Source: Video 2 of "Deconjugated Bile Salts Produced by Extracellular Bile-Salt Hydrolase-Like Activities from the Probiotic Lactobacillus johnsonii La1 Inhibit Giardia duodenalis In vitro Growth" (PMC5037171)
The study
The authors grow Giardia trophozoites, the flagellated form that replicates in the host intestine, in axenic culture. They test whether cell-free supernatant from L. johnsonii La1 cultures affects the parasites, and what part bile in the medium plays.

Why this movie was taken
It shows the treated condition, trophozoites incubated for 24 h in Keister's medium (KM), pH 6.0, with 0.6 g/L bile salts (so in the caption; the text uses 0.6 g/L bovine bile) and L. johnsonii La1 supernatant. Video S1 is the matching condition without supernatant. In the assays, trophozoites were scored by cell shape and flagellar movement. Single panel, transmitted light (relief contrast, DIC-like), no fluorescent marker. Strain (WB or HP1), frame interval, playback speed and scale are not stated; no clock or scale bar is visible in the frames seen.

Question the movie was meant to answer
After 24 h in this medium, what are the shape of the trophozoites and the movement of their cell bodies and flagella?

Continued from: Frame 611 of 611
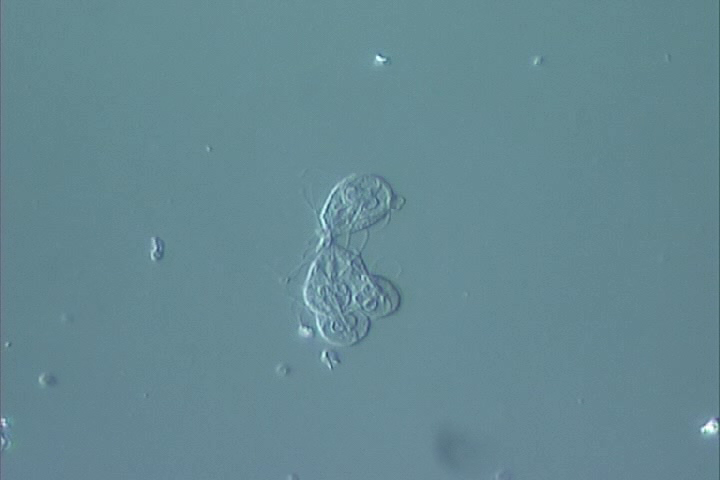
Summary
Giardia trophozoites swim, and position themselves for attachment, by beating eight flagella, each built on a dynein-driven axoneme; beating is not needed to stay attached (PMC3150270). After 24 h of treatment, about four trophozoites form a cluster with converging tapered ends. From frame 1 to 611 their bodies neither rock nor change outline, and the resolvable flagella hold the same curves. The only movement found within a cell is a small patch in the upper cell's rear that shifts slowly and irregularly. The surrounding fluid keeps moving. One crystal stops beside the cluster by about frame 55, creeps from about frame 130, comes free near frame 185, passes the upper cell's flagella around frame 225, and slows against a fixed crystal far from the cells around frames 345 to 385 before escaping. Another stalls by debris near the lowermost cell, slides around its front and stays snagged from about frame 225. Neither encounter produces a visible stroke, so the cells act as passive obstacles. Where I wrote "paralysed", "motionless" is safer because these cells may be dead. Real durations are unknown because the frame interval is not given.

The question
The trophozoites keep a rounded front, tapered rear and continuous outline, and show no detectable movement of bodies or flagella. Frames 1, 113, 225, 355 and 611 show this together: cells and clearer flagella match while free particles change position, so the recording is not frozen. In the matching movie without supernatant, two smooth, separate trophozoites beat their flagella and one pivots through about half a turn, so movement of this kind would have been seen. For this cluster the answer on outline and body movement is clear. For flagella it is nearly clear, since faint tips and flagella hidden under bodies could move unnoticed. For the treated population it is only partial, because one small group was filmed. The contrast with the untreated movie fits an effect of the supernatant, but two single fields cannot establish it, and the movie shows neither when motility stopped nor whether the cells are alive.

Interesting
1. Nuclei and internal axonemes stand out sharply in the treated cells, whereas untreated cells look smooth and full. Their membranes may be leaky and the cytoplasm thinned around a surviving cytoskeleton, as with the perforated membranes and persisting ventral discs reported after La1 bile salt hydrolase plus bile (PMC5810305). Focus or flattening could contribute; my confidence is moderate for the difference and low for its cause. A membrane-impermeant dye during filming would test it.

2. The tapered ends converge on a shared knot. In other work, Giardia daughters swim apart to finish division (PMC9089883), so lost motility might leave sisters joined. Tangling or sticky surfaces are equally possible; my confidence is low. Membrane labelling, or filming from the start of treatment, would test this.

3. The flagella hold curved shapes and do not visibly sway in the drift. Their axonemes may be locked in rigor, or they may be stuck to the surface or held by steady drag. The lack of beating is fairly certain, the cause is not. Reversing the flow, measuring ATP, and adding ATP to permeabilised cells would help separate these.

4. Bright crystals are about three to four times as numerous here as in the untreated field, but they occur in both. Some could be poorly soluble bile acids released by bacterial bile salt hydrolases, others salts or debris from the medium; my confidence is low. Raman spectroscopy of the crystals, cell-free controls, and a hydrolase-deficient La1 supernatant would test this.

